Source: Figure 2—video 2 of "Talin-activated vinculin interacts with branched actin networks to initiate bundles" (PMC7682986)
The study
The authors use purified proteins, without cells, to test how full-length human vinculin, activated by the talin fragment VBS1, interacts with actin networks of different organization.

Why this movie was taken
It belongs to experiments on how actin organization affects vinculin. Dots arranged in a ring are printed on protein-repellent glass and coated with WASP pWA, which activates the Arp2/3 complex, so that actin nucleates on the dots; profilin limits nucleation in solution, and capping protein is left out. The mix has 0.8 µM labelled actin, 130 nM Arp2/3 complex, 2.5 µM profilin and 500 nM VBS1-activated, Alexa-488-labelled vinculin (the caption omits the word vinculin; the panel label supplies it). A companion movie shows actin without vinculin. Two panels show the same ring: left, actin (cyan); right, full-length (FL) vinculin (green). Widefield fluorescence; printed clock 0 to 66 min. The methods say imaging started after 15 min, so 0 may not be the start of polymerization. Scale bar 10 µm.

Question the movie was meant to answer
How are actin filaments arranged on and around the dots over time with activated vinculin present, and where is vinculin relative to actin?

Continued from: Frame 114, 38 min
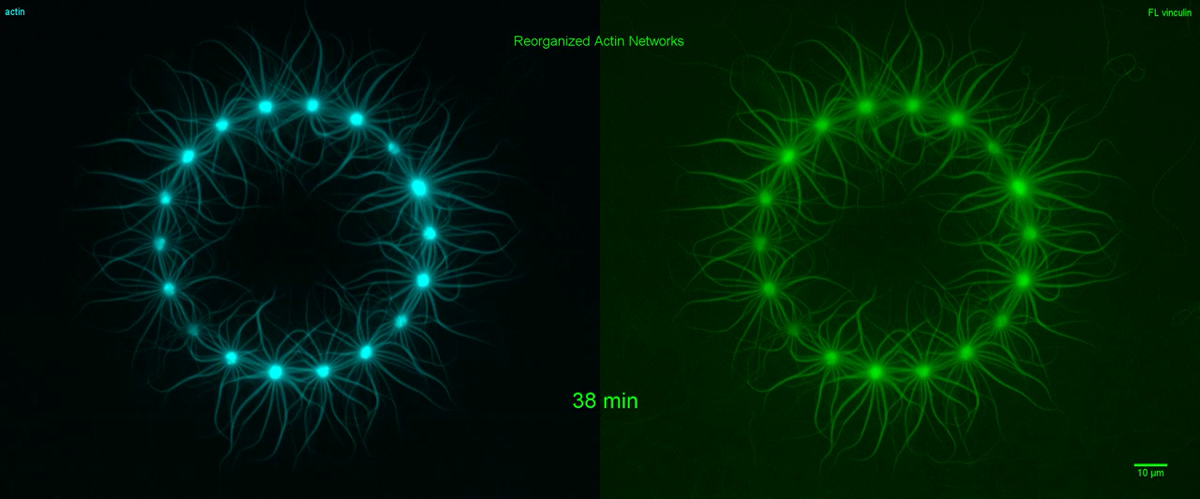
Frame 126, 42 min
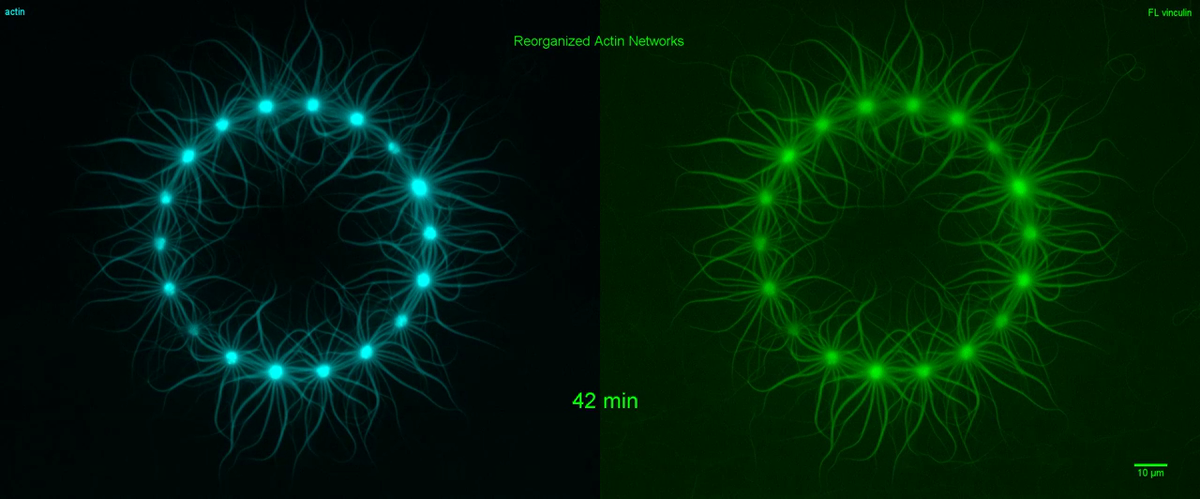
Bundles from the two sides of the ring's upper interior are joining along the faint strand. The bundle from an upper right dot now bends onto it from one end, the one from the upper left runs along it from the other, and actin between them has nearly doubled since 38 min, leaving an almost continuous line. The strand was there in vinculin long before actin became visible on it, so it probably served as a track on which vinculin could hold newly arriving filaments. Bundles entering from opposite ends could overlap antiparallel, but polarity is not visible.

Elsewhere actin tips keep advancing, about 2-4 µm farther than at 38 min on tracked fibres. That is roughly 0.7 µm per minute, so polymerizable actin is not exhausted.

The shaft shared by two dots at the lower left, the fibre bending back inside the right side of the ring and the lower-arc crossings keep their shapes. Existing paths are thus stable once formed, while new joins arise where growing ends meet. Vinculin still marks dots and fibres alike.

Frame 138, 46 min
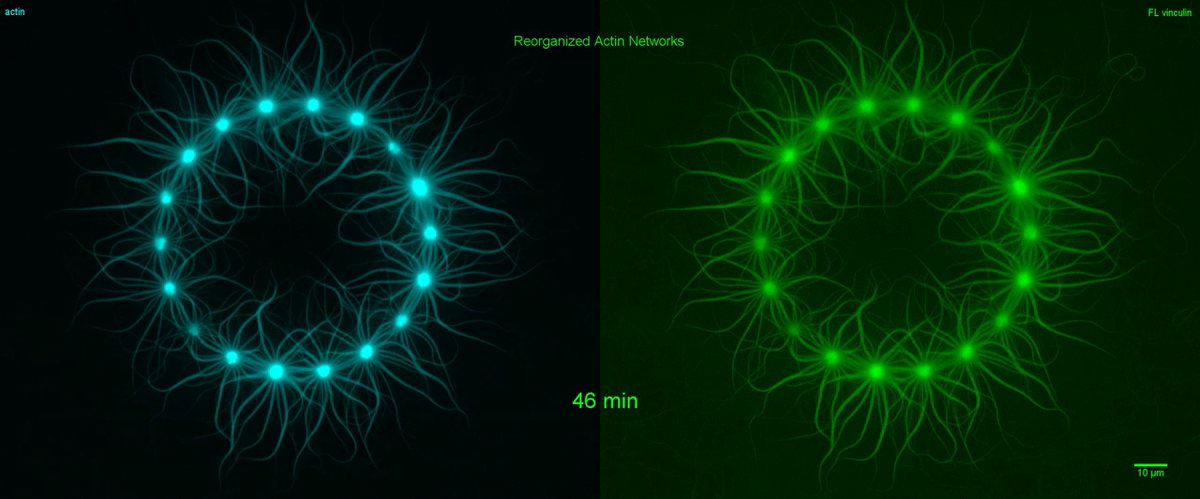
A continuous actin bundle now crosses the upper interior of the ring, linking the asters of upper-left and upper-right dots. Actin along the former faint strand rises by about half over this interval, and vinculin strengthens along the same line. Filaments from both sides are probably elongating along it and being crosslinked by vinculin, although overlap without crosslinking would look the same.

The asters also keep lengthening. Many tracked tips reach about 2-3 µm farther than at 42 min, roughly 0.6 µm per minute. The densest dots are too bright on this display to follow, while weaker ones still gain a little actin.

The fibre bending back inside the right of the ring, the shared shaft at lower left and many lower-arc crossings keep their shapes. Where fibres meet at steep angles they cross without joining, whereas bundles that run onto the same line have merged.

Vinculin brightens on dots, fibres and background together around 44 min and then returns, and actin rises and falls with it. This is probably an imaging fluctuation, not a burst of binding.

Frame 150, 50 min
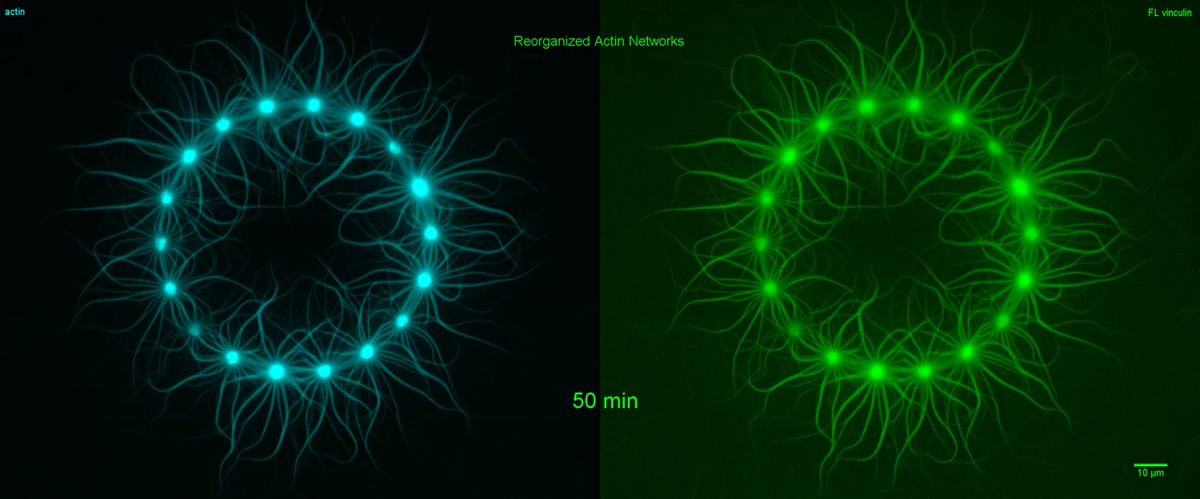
The asters keep elongating, but more slowly. Tracked actin tips reach about 2 µm farther than at 46 min, roughly 0.5-0.6 µm per minute against about 0.9 early on. This fits a shrinking pool of polymerizable actin that is not yet used up.

The main change is in the upper interior, where the bundle linking upper-left and upper-right asters gains about 40% in actin. It thickens along a fixed line without pulling its bases sideways. Filaments are probably added along it from both ends, and vinculin, which marks its whole length, could hold them together. Contact between bundles in the presence of active vinculin has therefore built a lasting bridge between distant dots.

The rest of the layout persists: the fibre bending back inside the right of the ring, the shared shaft at lower left and the lower-arc crossings all keep their shapes, probably because fibres are anchored at the dots and held along their length.

Vinculin brightens at the end on dots, fibres and background alike, without a matching gain in actin, so this again looks like an imaging fluctuation. It still marks both structures.

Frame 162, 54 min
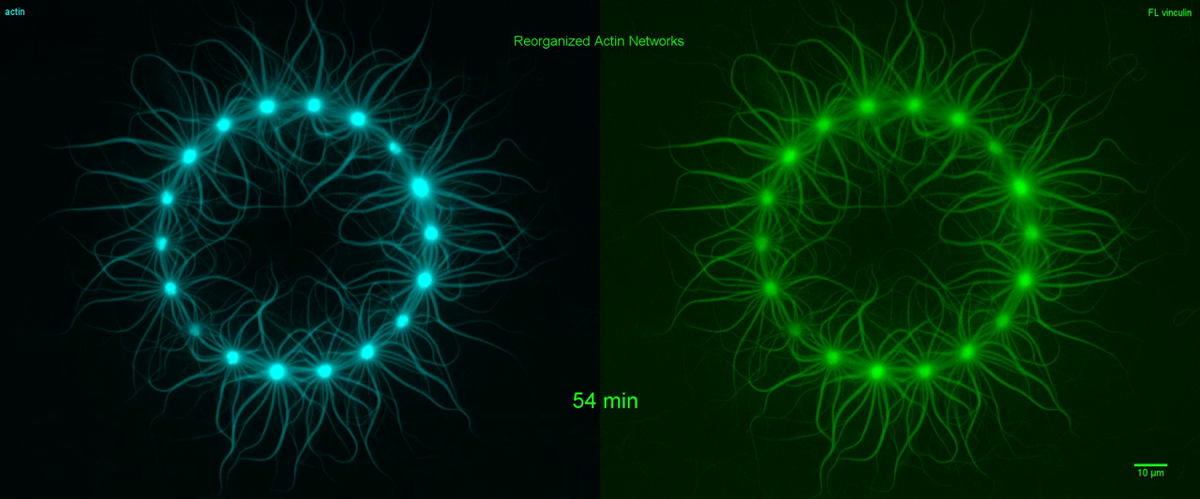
The asters are still growing, slowly, within a nearly fixed layout. Tracked actin tips reach about 2 µm farther than at 50 min on most fibres, roughly 0.5 µm per minute. Polymerizable actin is probably lower than at the start but not exhausted.

The bundle spanning the upper interior gains about another quarter in actin, and the bands between adjacent dots also strengthen. Actin therefore goes into thickening links between asters as well as into their outer tips, probably by filaments added along existing bundles, with vinculin able to hold them there.

The shared shaft at lower left and the fibre bending back inside the right of the ring keep their shapes. Fibres also do not shorten or fade, so any filament turnover leaves the architecture intact.

Vinculin dims by 52 min on dots, fibres and background together while actin stays put. Release from filaments should raise the free pool, not lower it, so this is again probably an imaging fluctuation. Vinculin still follows the fibres as well as the dots.

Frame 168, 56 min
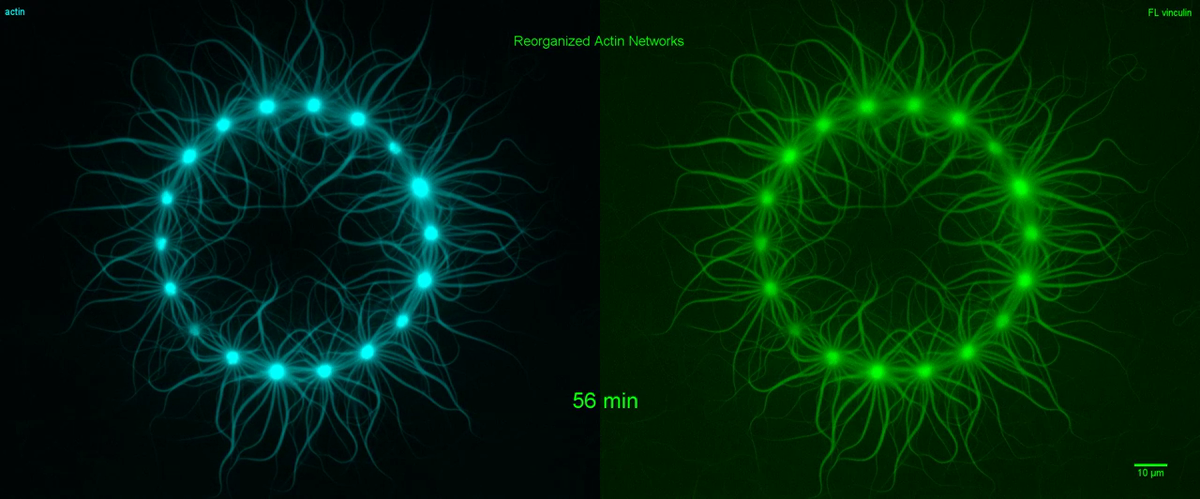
The asters change little over these two minutes, but they have not stopped. Tracked actin tips gain about 1 µm, consistent with continued elongation near 0.5 µm per minute. So short a step shows neither depletion of polymerizable actin nor its absence by itself.

The bundle across the upper interior gains a little more actin, so the link between upper-left and upper-right asters is still thickening. The shared shaft at lower left and the fibre bending back inside the right of the ring hold their courses, without sliding or splitting. Such persistence fits fibres that are crosslinked, entangled or held near the surface, but does not single out vinculin as the cause.

Vinculin still marks dots, the links between them and the curved fibres. Its slight brightening at the end is shared by all of these and by the background, more than actin gains, so it is not evidence of new binding.

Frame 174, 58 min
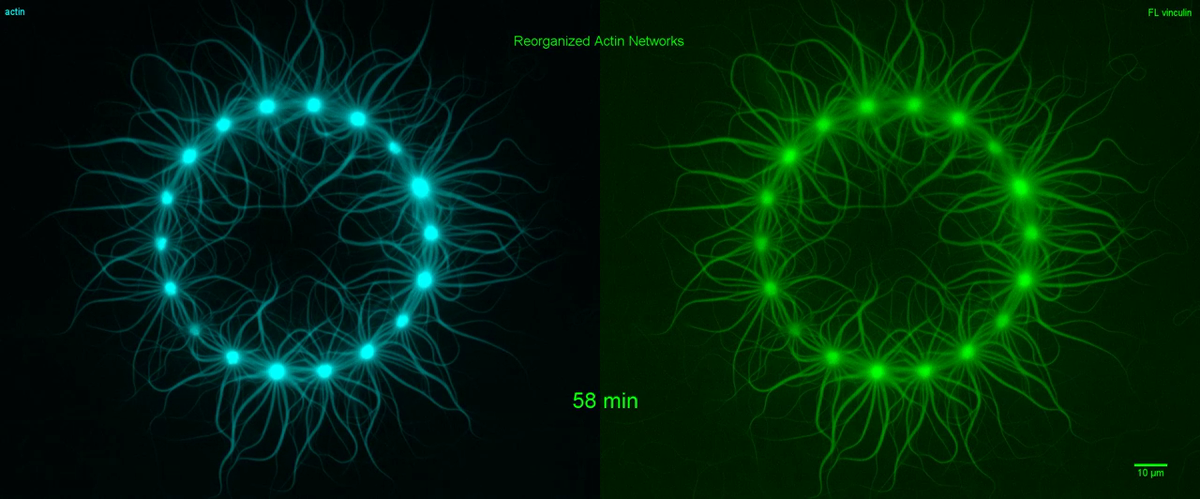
The asters again hold their layout while their edges keep elongating. Tracked actin tips reach about 1 µm farther, compatible with growth near 0.5 µm per minute, though one such step is barely above what brightness changes could mimic.

The longest fibres give a steadier gauge. On the upper left one can now be followed about 50 µm from its dot, against a few micrometres at 0 min. That averages about 0.8 µm per minute, below the early pace of about 0.9-1 and above the recent one, so growth has probably slowed gradually as polymerizable actin was used up, without stopping. A fibre made of overlapping filaments would make this estimate less direct.

The bundle across the upper interior continues to gain actin, strengthening the link between asters. The shared shaft at lower left and the fibre bending back inside the right of the ring keep their positions. Vinculin still marks dots and fibres alike.

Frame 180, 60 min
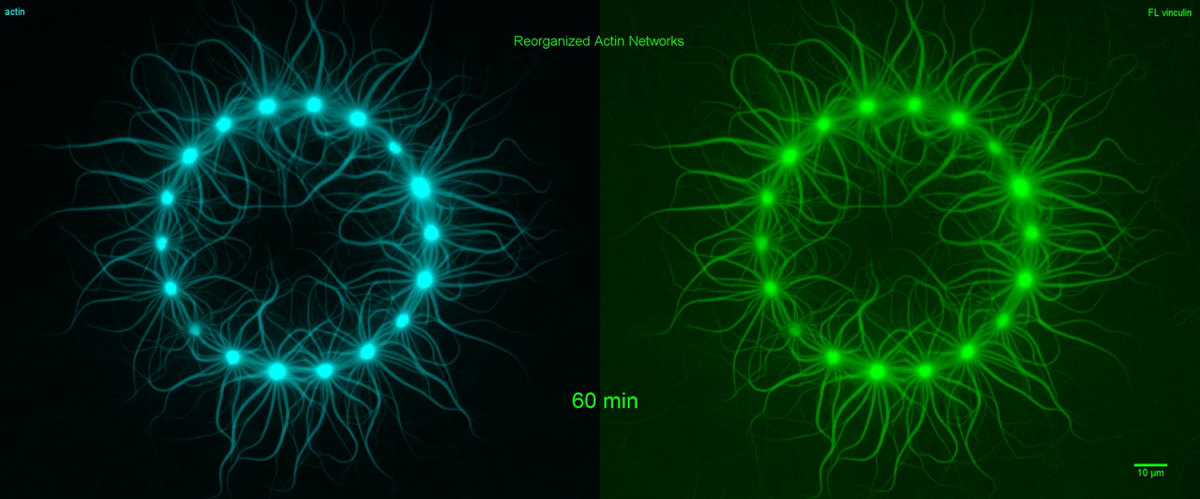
The asters keep their layout over these two minutes. Actin tips gain about 1-2 µm on many tracked fibres, although both channels are imaged brighter at 60 min, which brings faint tips into view. The bundle across the upper interior, the shared shaft at lower left and the fibre bending back inside the right of the ring persist without sliding or splitting.

Vinculin brightens abruptly at the end on dots, fibres and background, and actin fibres brighten too. A sudden, global rise points to imaging, not a burst of binding or assembly.

Dots stand out less from their fibres in vinculin than in actin, which could suggest enrichment on the fibres. In the first half hour, however, before most dots saturated, dots and fibres of equal actin brightness carried similar vinculin, with slightly more on the dots. The difference therefore probably reflects how strong signals are compressed in the vinculin display, or limited vinculin on the densest actin, and gives no evidence that vinculin prefers the outgrowing filaments to the branched mesh.

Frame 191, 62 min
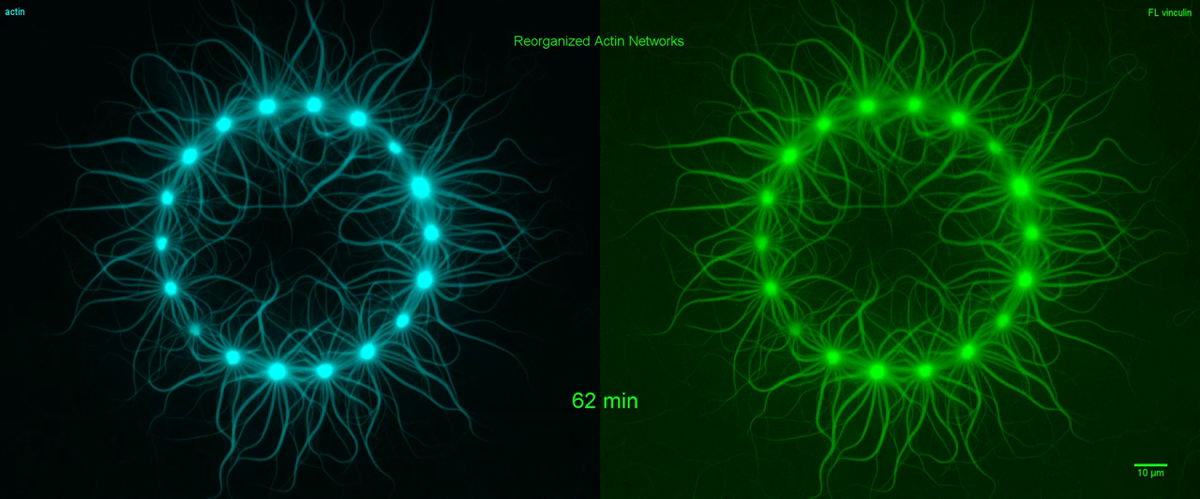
The asters do not visibly reorganize over these two minutes, and most tips gain about 1 µm or less. That is compatible with the recent slow elongation near 0.5 µm per minute and too little to show depletion of polymerizable actin.

Outside the right of the ring, nearly 30 µm from the dots, several curved fibres from neighbouring asters converge on one point and spread apart again beyond it. The convergence point stays put and its arms do not zip together. Vinculin could be crosslinking the fibres there, but simple crossing or entanglement would look the same. If it is a crosslink, it holds the fibres without drawing them into one bundle, unlike the upper interior, where bundles from two sides have fused into a single link.

Vinculin stays as bright as at 60 min on dots, fibres and background, while actin keeps its layout. Vinculin still marks both dots and outgrowing fibres.

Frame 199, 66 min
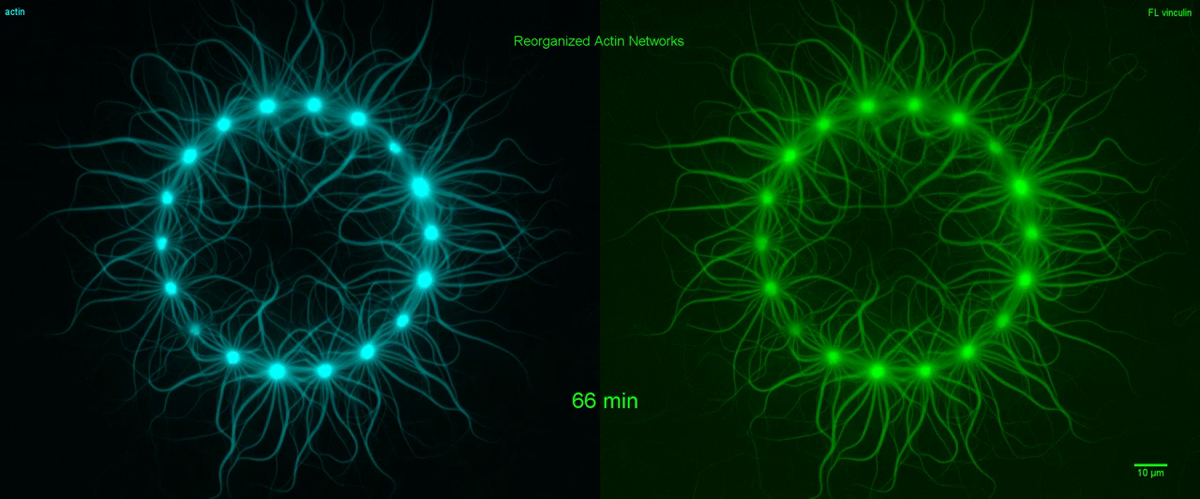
Elongation continues to the end, with several outer tips about 2-3 µm farther than at 62 min even though actin is imaged slightly dimmer. Barbed ends therefore still have polymerizable actin, at roughly half the early growth rate. The bundle across the upper interior and the shared shaft at lower left persist, and the convergence point outside the right of the ring neither zips nor slides. Vinculin dims on dots, fibres and background together by 66 min, and actin dims a little with it, so this is probably an imaging fluctuation, not unbinding.

Over the whole hour, short spokes on separate dots became long, curved, probably bundled fibres, some about 50 µm long, that overlap their neighbours and link adjacent dots. Some merged into shared bundles, at the lower left from 14-18 min and across the upper interior from about 42 min, while many crossings stayed crossings. Vinculin coincided with actin throughout, on dots and outgrowing fibres, with no demonstrated preference. In the companion actin-only movie, dots carry only short spikes within a diffuse haze, so the long, discrete bundles probably depend on vinculin.

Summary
PWA-coated dots activate the Arp2/3 complex, which builds branched actin, while uncapped barbed ends can keep growing outward. Profilin largely confines nucleation to the dots. At 0 min the dots are separate asters with spokes a few micrometres long, unevenly loaded and already vinculin-positive. By 4 min the longest spokes reach roughly 10 µm, and by 8 min, at about 15 µm, neighbouring asters overlap.

Fibres then lengthen throughout, at about 0.9 µm per minute to 20 min, 0.65 from 20 to 50 min and 0.5 to the end, when the longest are about 50 µm. The gradual slowing fits a shrinking pool of actin, but growth does not stop. Dots gain actin steadily until the display saturates.

Asters also join. At the lower left, fibres from two dots meet by 14 min and share one shaft from 18 min. In the upper interior, bundles from upper-left and upper-right dots run onto a faint strand and form a continuous bundle by 42-46 min, which keeps thickening. Many other crossings persist without merging. Repeated brightness swings, mostly shared by dots, fibres and background, are imaging fluctuations.

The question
Actin forms dense foci on the dots, with long, curved, probably bundled fibres radiating from them, bridging neighbours and in places merging. Activated vinculin coincides with actin on both structures throughout (0, 18, 34, 54 and 66 min). Dots stand out less from fibres in vinculin than in actin, but at equal actin brightness dots and fibres carry similar vinculin before saturation, so a preference for fibres is not supported.

The companion actin-only movie shows short spikes within a diffuse haze up to 47 min, without long discrete fibres. Together the two movies answer the question well: with vinculin the outgrowing actin is organized into bundles. The control has more widely spaced dots and different display scaling. Filament number and polarity remain unresolved.

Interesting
1. A vinculin-positive strand crosses the upper interior by 8 min, long before actin is visible on it, and becomes the line along which two distant asters join. Vinculin on the strand may capture incoming bundles. The order is clear, the capture is a guess, and the two sides may overlap antiparallel. Test: image single-filament growth direction, with and without a vinculin tail mutant that binds actin but does not bundle it.

2. Fibres hold strong curves for tens of minutes, and merged shafts keep a fixed junction while thickening, so bundles grow by addition without visible zipping. Entanglement or the surface may hold them. Persistence is clear, the cause is not. Test: vary vinculin dose and crowding agent, and apply flow or sever a fibre with a laser to see whether it springs straight.

3. Dots start unevenly, and some catch up: a nearly invisible left dot at 0 min is dense by 54 min, while another at lower left stays dim. Uneven pWA density or scarce primer filaments could explain this. The lag is clear, the cause uncertain. Test: measure labelled pWA per dot, and add preformed primers.

